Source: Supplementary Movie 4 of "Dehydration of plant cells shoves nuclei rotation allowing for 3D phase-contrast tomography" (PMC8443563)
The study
The authors let a single layer of living onion epidermal cells lose water between two glass slides (20 °C, 35% humidity), film it by digital holography, and ask whether this helps 3D phase imaging of nuclei.

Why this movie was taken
It follows the nuclei of three cells during drying. No dye is used. Top left: quantitative phase map (grey, -8 to 12 rad; axes in µm), with cell walls outlined red, nuclei 1, 2 and 3 outlined green, cyan and yellow, and dots for the centroids of nucleus (blue) and cell (red). Three 3D plots: each nucleus's position relative to its cell centroid (x, y) and to the lower surface of the cell layer (z), with projections; dot colour is time. Right: nuclear area in the xy-plane (top) and orientation to the x-axis (bottom). Dashed vertical lines mark each cell's plasmolysis time (membrane detaching from wall). 203 frames, 6 min apart, 0 to 1212 min.

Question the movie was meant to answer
Do the position, projected area and orientation of the nuclei change as the cells lose water, and if so, when relative to plasmolysis?

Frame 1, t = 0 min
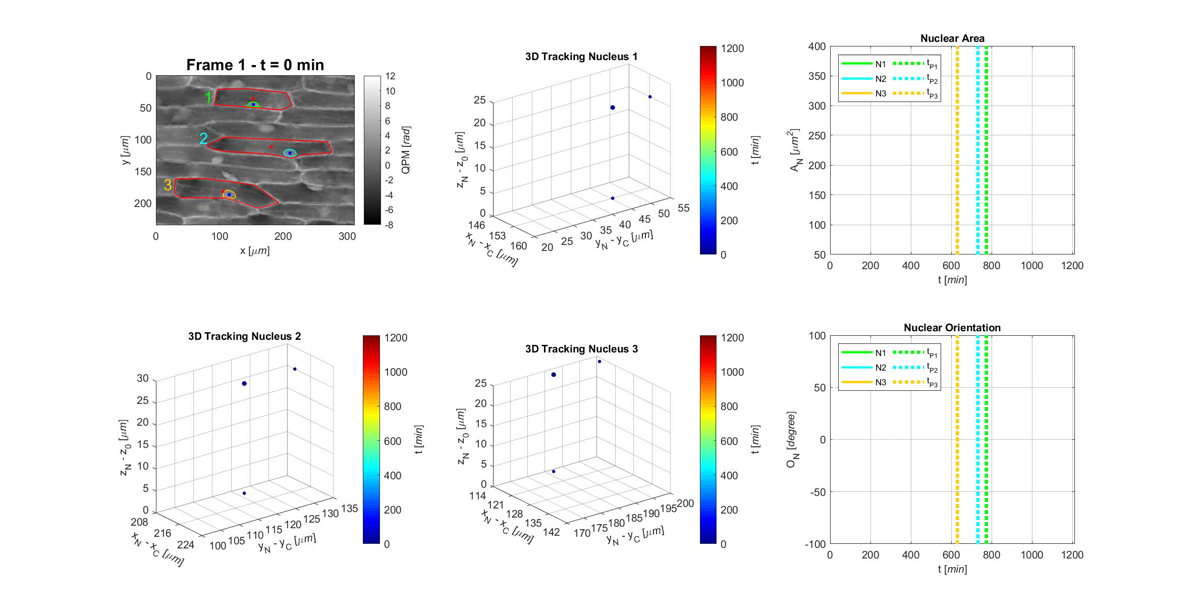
Each onion epidermal cell is mostly one large vacuole, which squeezes the cytoplasm and nucleus into a thin layer against the wall. Osmotic water uptake normally generates turgor that presses the protoplast outward, while actin strands and microtubules help hold or move the nucleus. As water is lost, turgor should fall and the vacuole shrink; at plasmolysis, the membrane pulls away from the wall. The experiment asks whether the nucleus shifts, turns or changes projected area as this support fails, and whether it does so before or after detachment.

At the start the cells look turgid: their long outlines are full and tightly joined, with no visible gap inside the walls. All three nuclei lie off the midline against a long side wall. Nuclei 1 and 3 are dome-shaped, flat side to the wall, probably pressed there by the vacuole, while nucleus 2 is a more complete oval. The plots put them roughly 20–25 µm above the layer's lower surface, so they are not resting on the cell floor. Phase contrast reflects refractive index and thickness together, so brightness alone cannot report water content. The marked plasmolysis times, about 630 min for cell 3, 730 for cell 2 and 775 for cell 1, leave a long pre-plasmolytic period to follow.

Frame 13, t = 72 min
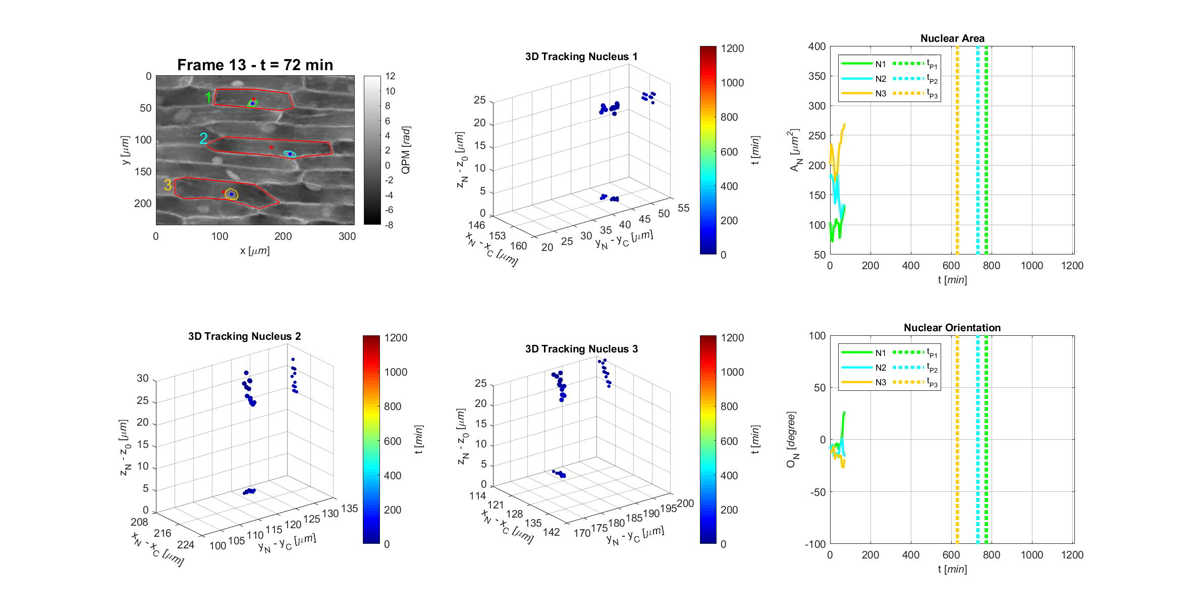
Well before plasmolysis, the nuclei are already moving inside cells that still fill their walls. Nuclei 2 and 3 descend by roughly 4–5 µm toward the lower surface, nucleus 2 with little sideways travel and nucleus 3 while slipping about 3 µm along its cell, whereas nucleus 1 keeps nearly the same height. Nucleus 1 also eases slightly away from the side wall, and nucleus 3 now shows a fuller oval. Early turgor loss may be loosening the vacuole's squeeze on them, but actin-driven movement or thinning of the cell layer could also lower a nucleus, and turgor is not measured here.

Projected area follows no shared trend: after dips, nucleus 3 reaches about 270 µm² and nucleus 1 about 130, while nucleus 2 falls from about 185 to 130. Such reversals within minutes argue against steady nuclear swelling or shrinkage; tilting, changing shape or uncertain outlines are likelier. Nucleus 1's late swing to about +25° coincides with its rounding, which makes its long axis poorly defined, so rotation is not yet convincing.

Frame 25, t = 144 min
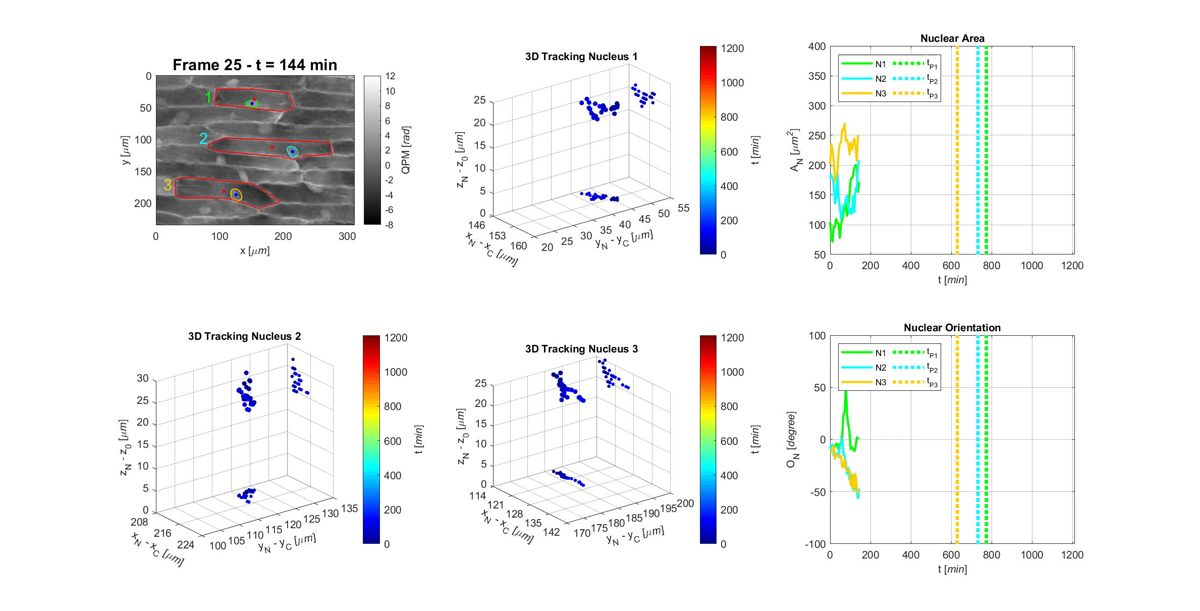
Nuclei 2 and 3 are now turning steadily, still hundreds of minutes before plasmolysis and inside cells that fill their walls. Both go from roughly −15 to −25° to about −50°, and their outlines tilt visibly against the cell's long axis. Nucleus 2 also eases off its side wall, while nucleus 3 drifts several µm along its cell toward the tapered end. Their early descent reverses for a while: around 80–110 min nucleus 2 climbs back by about 4 µm and nucleus 3 by 2–3 µm, before both settle near 21 µm, so this is not simple sinking. A slackening vacuole may let each nucleus pivot on remaining cytoskeletal attachments, but active actin-driven transport would look much the same.

Nucleus 1 peaks near +50° and falls back to about 0°, which supports reading its earlier swing as an ill-defined axis rather than lasting rotation. Its projected area briefly reaches nearly 200 µm², that of nucleus 2 rebounds to about 200, and nucleus 3 fluctuates between about 200 and 250. Without a shared direction, nuclear tilt or flattening explains these changes better than uniform water loss from the nuclei.

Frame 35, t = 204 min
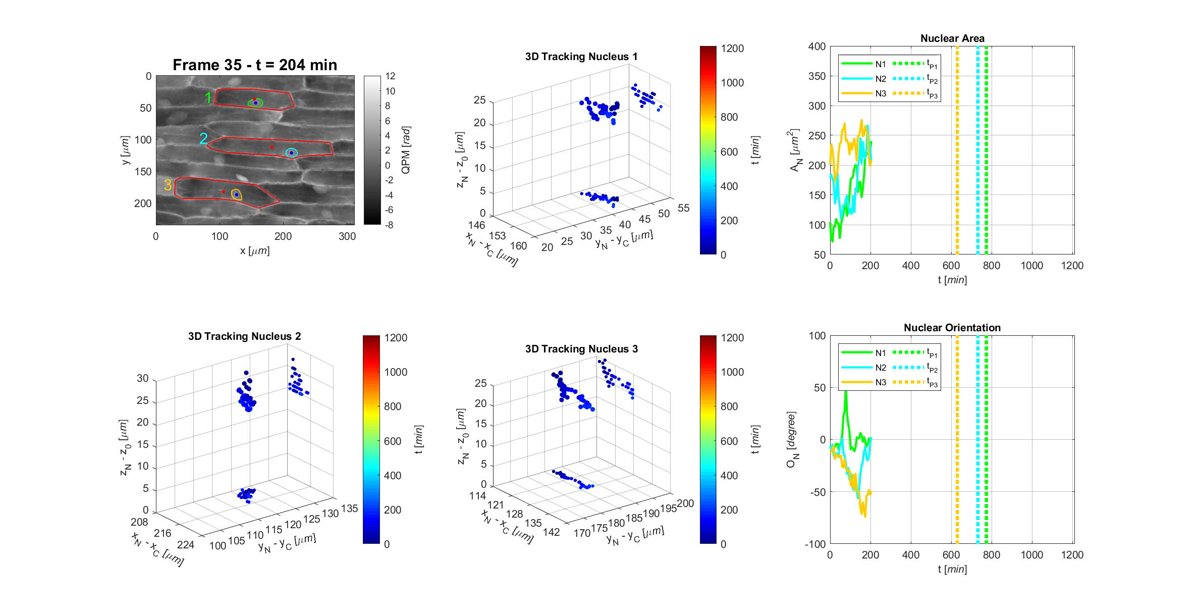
Nucleus 2 undoes its turn, making the rotation a reversible excursion. It swings from about −55° back to near 0°, and its outline again lies along the cell. Nucleus 3 turns further, to about −75°, then returns to roughly −50°, while shifting a little further along and down its earlier path. Reversals of this kind fit a nucleus pivoting on cytoskeletal attachments, by active pulling or loosened support, better than one-way collapse. The cells still fill their walls.

Nucleus 1 holds near 0° and slides about 5 µm back along its cell at nearly constant height, while its projected area has risen from below 100 µm² early on to about 240. Nucleus 2 reaches about 265 before easing back, while nucleus 3 fluctuates without a clear trend. The sustained rise in nucleus 1 goes beyond outline noise, and its phase contrast against the surrounding cell falls from about 5 to 3 rad meanwhile. A flattened nucleus rolling from edge-on against the side wall toward face-on would enlarge its projection and shorten the light path in just this way, but flattening or dilution by real swelling remains possible without volume.

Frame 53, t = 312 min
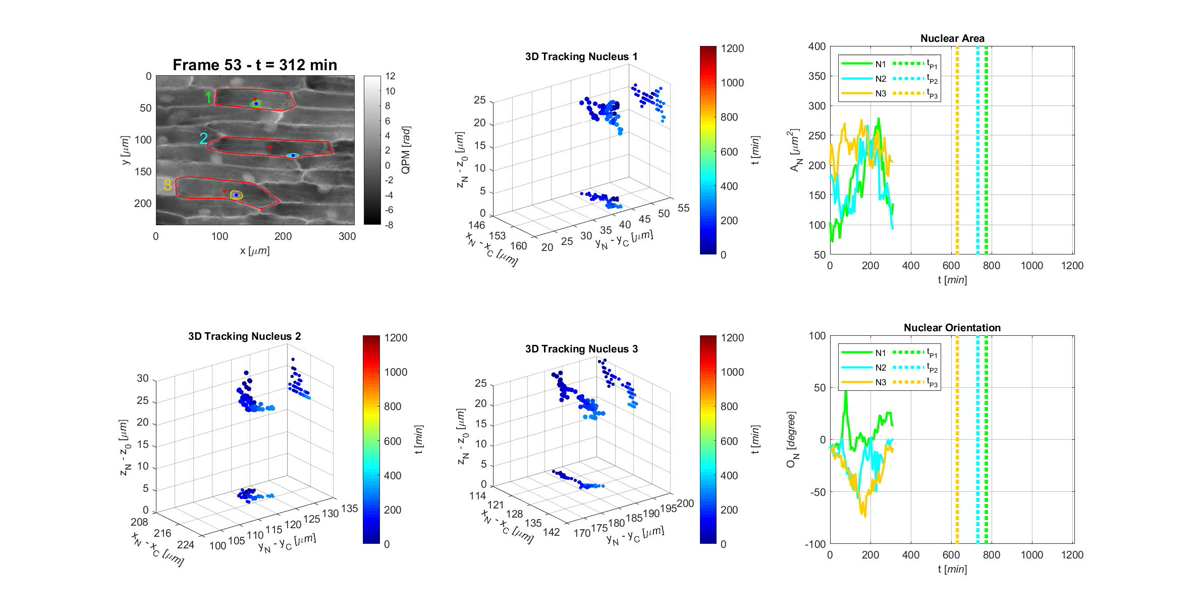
Nuclear movement remains reversible, and nucleus 2 is now being pressed back against its side wall. It shifts about 4 µm sideways, and its oval narrows to a thin lens along the wall. Its projected area dips, rebounds, then falls to about 95 µm², while its phase contrast rises from about 3 to more than 5 rad, as expected if a flattened nucleus turns edge-on. Its orientation makes another negative swing before returning near 0°. This argues against a vacuole squeeze that simply loosens as drying proceeds. Local cytoplasmic rearrangement or actin-driven pulling probably contributes.

Nucleus 1's area peaks near 280 µm² around 240 min, then halves to roughly 135, making its rise transient. It first climbs a few µm, then drops from about 23 to 16 µm above the layer's base and turns modestly positive. Rolling back toward edge-on fits better than swelling followed by rapid water loss, though without volume neither can be excluded. Nucleus 3 realigns with its cell, from about −50° to −10°, and sinks by 3–4 µm, with its area easing to around 200. No membrane detachment is visible, so these changes still precede plasmolysis.

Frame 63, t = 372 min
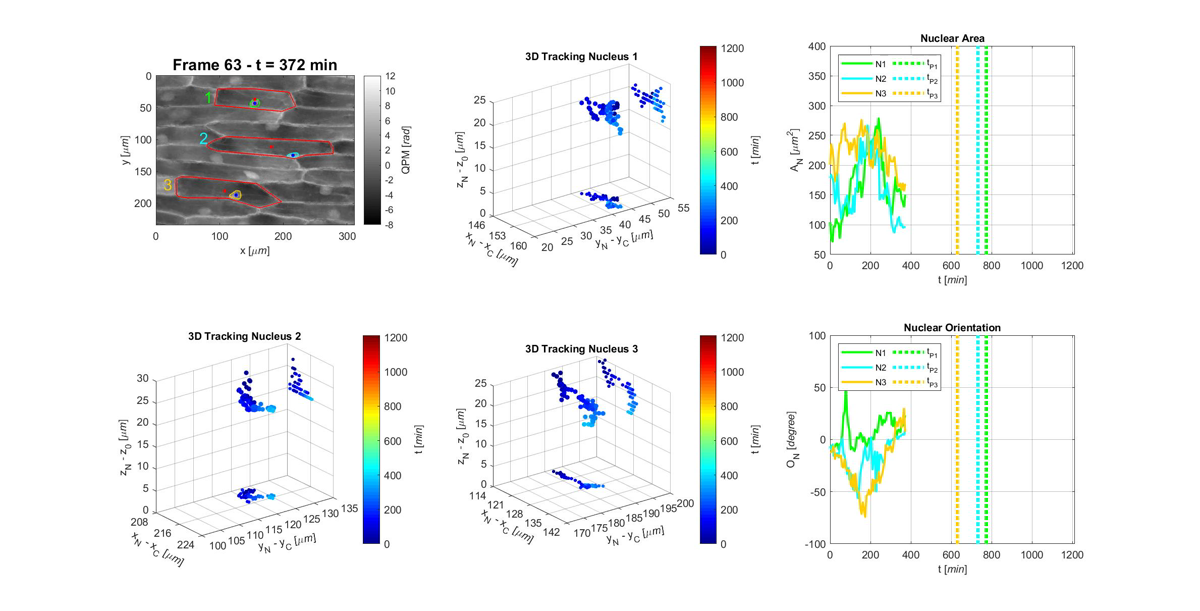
Nuclei 1 and 3 are moving in opposite directions, so thinning of the whole layer cannot be all that sets their height. Nucleus 1 climbs back by about 3 µm, recovering most of its recent drop, and its area rebounds briefly before settling near 150 µm². Nucleus 3 sinks by only 1–2 µm while sliding 2–3 µm back along its cell, and its long axis passes through alignment with the cell to tilt the other way, from about −10° to a positive angle of roughly 10–30°. Its projected area drops from about 200 to 155 µm², and its outline becomes irregular. Turning and a smaller projection together suggest that it is being reoriented within its cytoplasmic pocket. Its phase contrast rises as its area falls, which fits an edge-on turn, but real water loss from the nucleus would also reduce its area and concentrate its contents.

Nucleus 2 stays a thin lens against its side wall, near 0° and 90–115 µm², so the pressing there has now lasted about an hour. All three areas now lie below their earlier peaks, but they fell at different times, so a common dehydration response is not established. No membrane has visibly detached.

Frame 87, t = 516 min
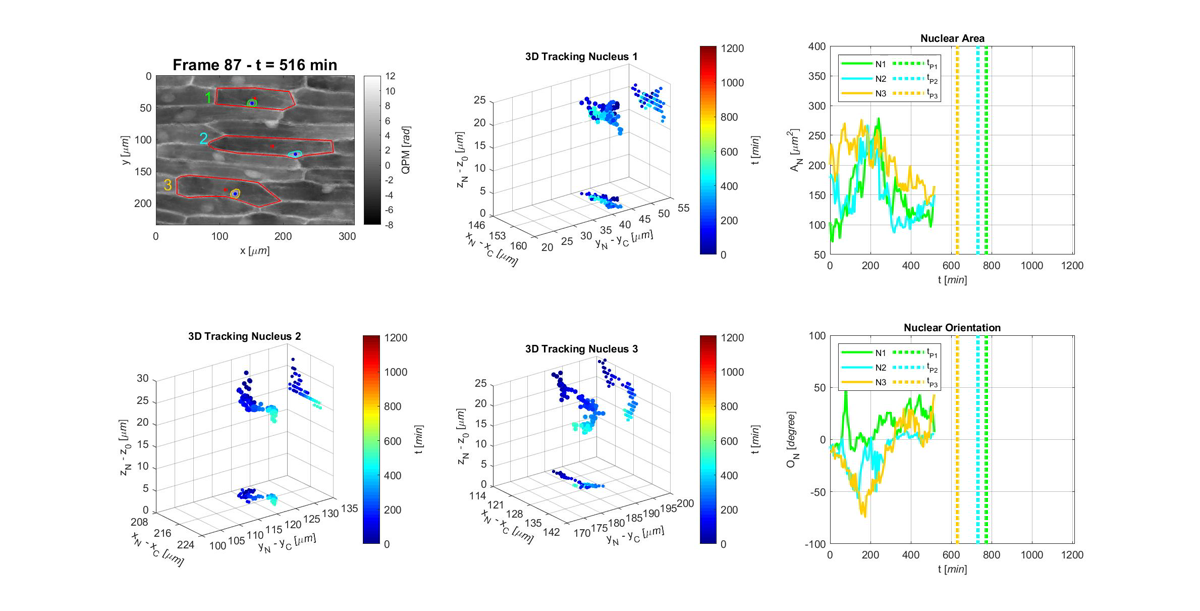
The nuclei are settling into a quieter phase, still before any plasmolysis time is reached. Nucleus 2 stays pinned as a lens on its side wall, near 0° and at a nearly constant height, but its projected area recovers from about 95 to 130 µm² or slightly more, so the pressing did not lock it into one shape. Nucleus 3 reaches about 13–14 µm above the layer's base near 450–480 min and then backs up to about 15 rather than continuing to descend. Its positive tilt falls to around 0° by about 450–490 min, then swings abruptly towards +45° at the end.

Nucleus 1 turns to about +45° near 450 min, then swings partly back and on towards 0°, while its area falls to about 95 µm² before a late rise. It travels 5–6 µm along its cell, and its height fluctuates between about 17 and 20 µm, with no lasting recovery or loss.

All three areas now cluster below their earlier peaks, mostly near 100–175 µm², yet nucleus 1 is no smaller than at the start. Reorientation or rounding is therefore still as plausible as nuclear water loss. The cells show no clear membrane detachment, though turgor has probably continued to fall.

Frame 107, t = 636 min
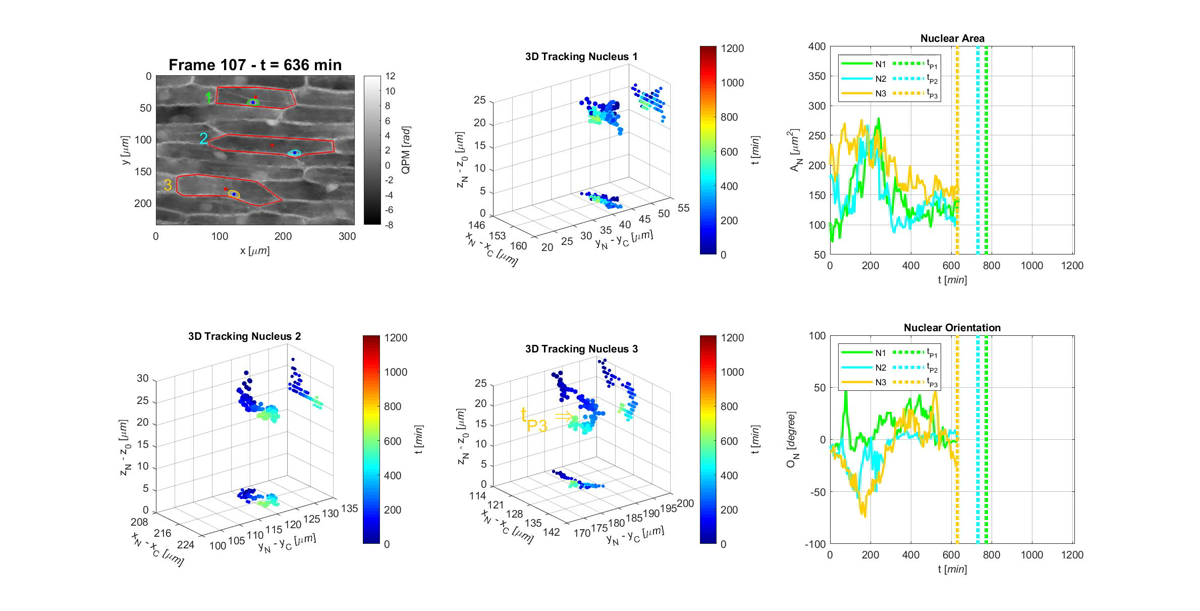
Cell 3 has now reached its marked plasmolysis time, about 630 min, so its membrane should be starting to detach, although no clear gap shows inside its wall. Nucleus 3 makes no abrupt jump at this point. It stays roughly 15 µm above the layer's base, and its area fluctuates around 150–175 µm², so most of its sinking and shrinkage preceded detachment. Its orientation did change beforehand, from a brief peak near +45° through 0° to about −25°, and it slid about 4 µm back along its cell, leaving it lying along the oblique lower wall. Residual vacuole pressure or cytoskeletal anchoring probably holds it there.

The interior of cell 3 also gains about 1 rad of phase by the end, and cell 1 does so more weakly, but cell 2 does not. Concentrating vacuolar sap would raise refractive index, but changed thickness or phase background could contribute.

Nuclei 1 and 2 are still before their marked times. Nucleus 1 barely relocates, loses its positive tilt and settles near 0°. Nucleus 2 stays near 0° on its wall at constant height, slipping a few µm along it, and both areas fluctuate around 100–155 µm², extending the quiet phase.

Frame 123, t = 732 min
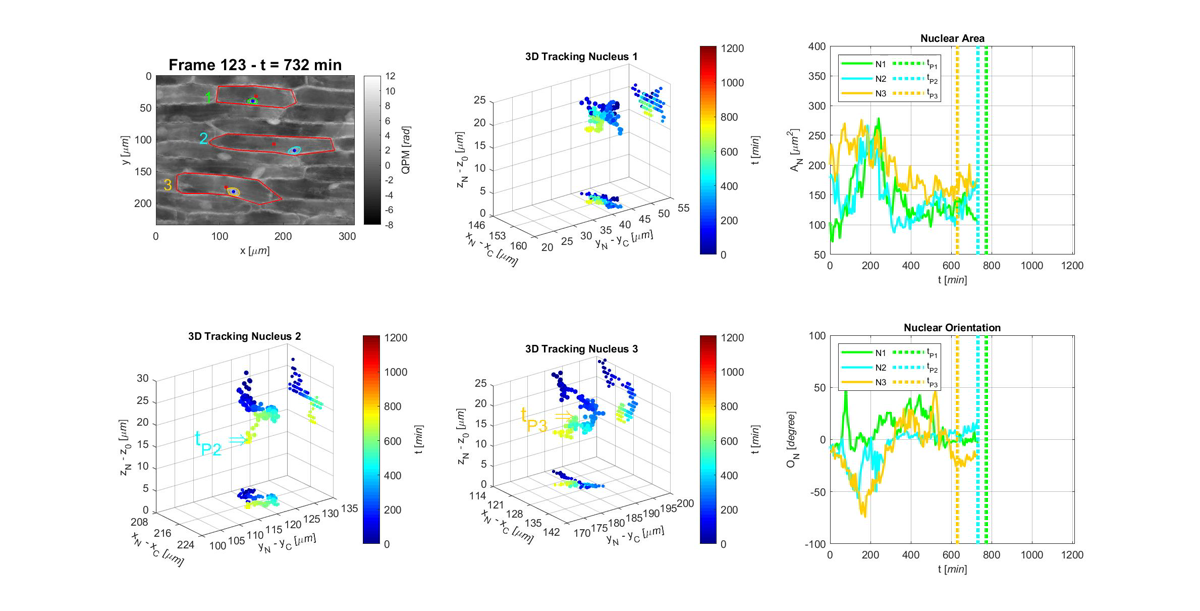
The quiet phase ends as nucleus 2 rounds up and drops just before its cell reaches its plasmolysis time, about 730 min. Its lens fills out into a slightly tilted oval that still touches the side wall, its projected area rises from about 115 to roughly 150–170 µm², and it falls from about 20 to 15 µm, nearly all of it between about 655 and 700 min. A weaker vacuole squeeze would explain both changes, and probably loosens this nucleus before the membrane detaches. Active actin pulling or cell-layer thinning could contribute. Growing projected area during water loss argues for a change of shape or tilt rather than swelling.

In cell 3, plasmolysis is now visible. From about 680 min a rounded protoplast edge draws back inside the tapered tip, while its long sides stay close to the wall. Nucleus 3 lies beside one of those long sides, which may be why detachment has not dislodged it. It sinks only about 2 µm, keeps a modest negative tilt, and its area fluctuates around 150–200 µm². Nucleus 1 also sinks by about 2 µm but stays against its wall near 0°. All three nuclei therefore descend, by unequal amounts, with no clear inward movement within their cells.

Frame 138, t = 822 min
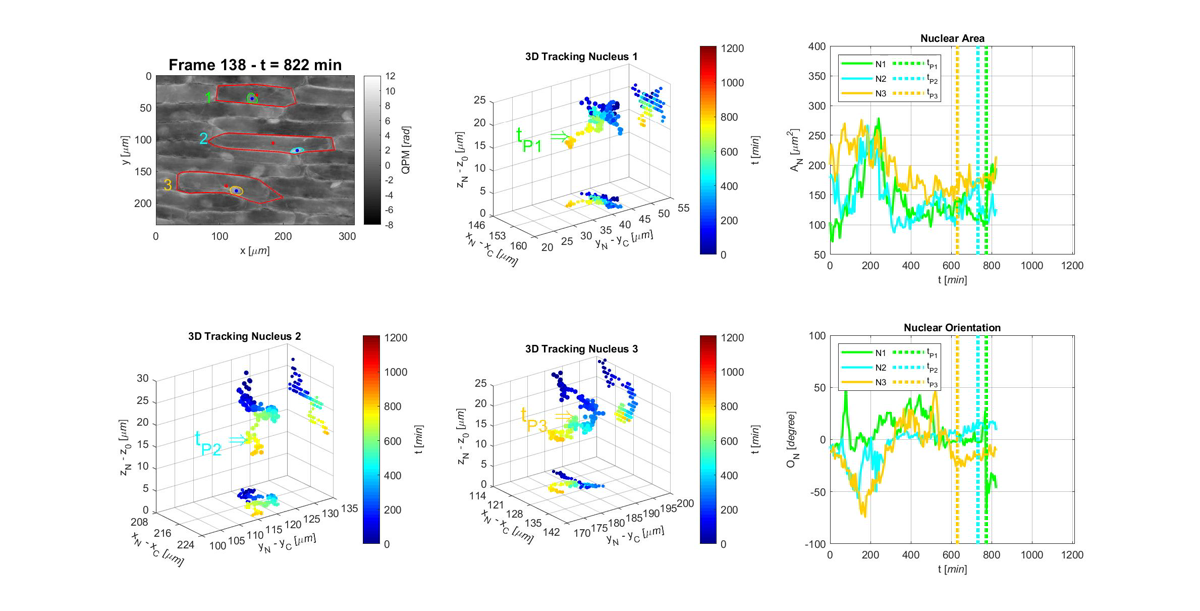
Cell 1 reaches its plasmolysis time, about 775 min, and nucleus 1 begins to come off its side wall around that moment. It moves about 3 µm toward its cell's midline and sinks only about 2 µm. The flat dome becomes a taller, rounder outline, area climbs from about 110 to 200 µm² while its phase contrast falls, and orientation flicks to about +25°, then flips to about −70° before easing to −40 or −50°. Loss of the vacuole's squeeze probably lets the nucleus round up and tip off the wall. As it rounds, though, its long axis is poorly defined, so the flip may overstate true rotation, and swelling seems unlikely in a drying cell.

Nucleus 3 stays beside its wall but starts to slide along its cell toward the tapered tip, by about 4 µm, and its area rises towards 200 µm², nearly three hours after its cell's plasmolysis time. Nucleus 2 holds near 14–15 µm and is again lens-like at its wall. The protoplast of cell 3 has withdrawn clearly from the tip, while its long sides remain close to the wall. Retreat from the end walls therefore leaves a nucleus on a side wall largely undisturbed at first.

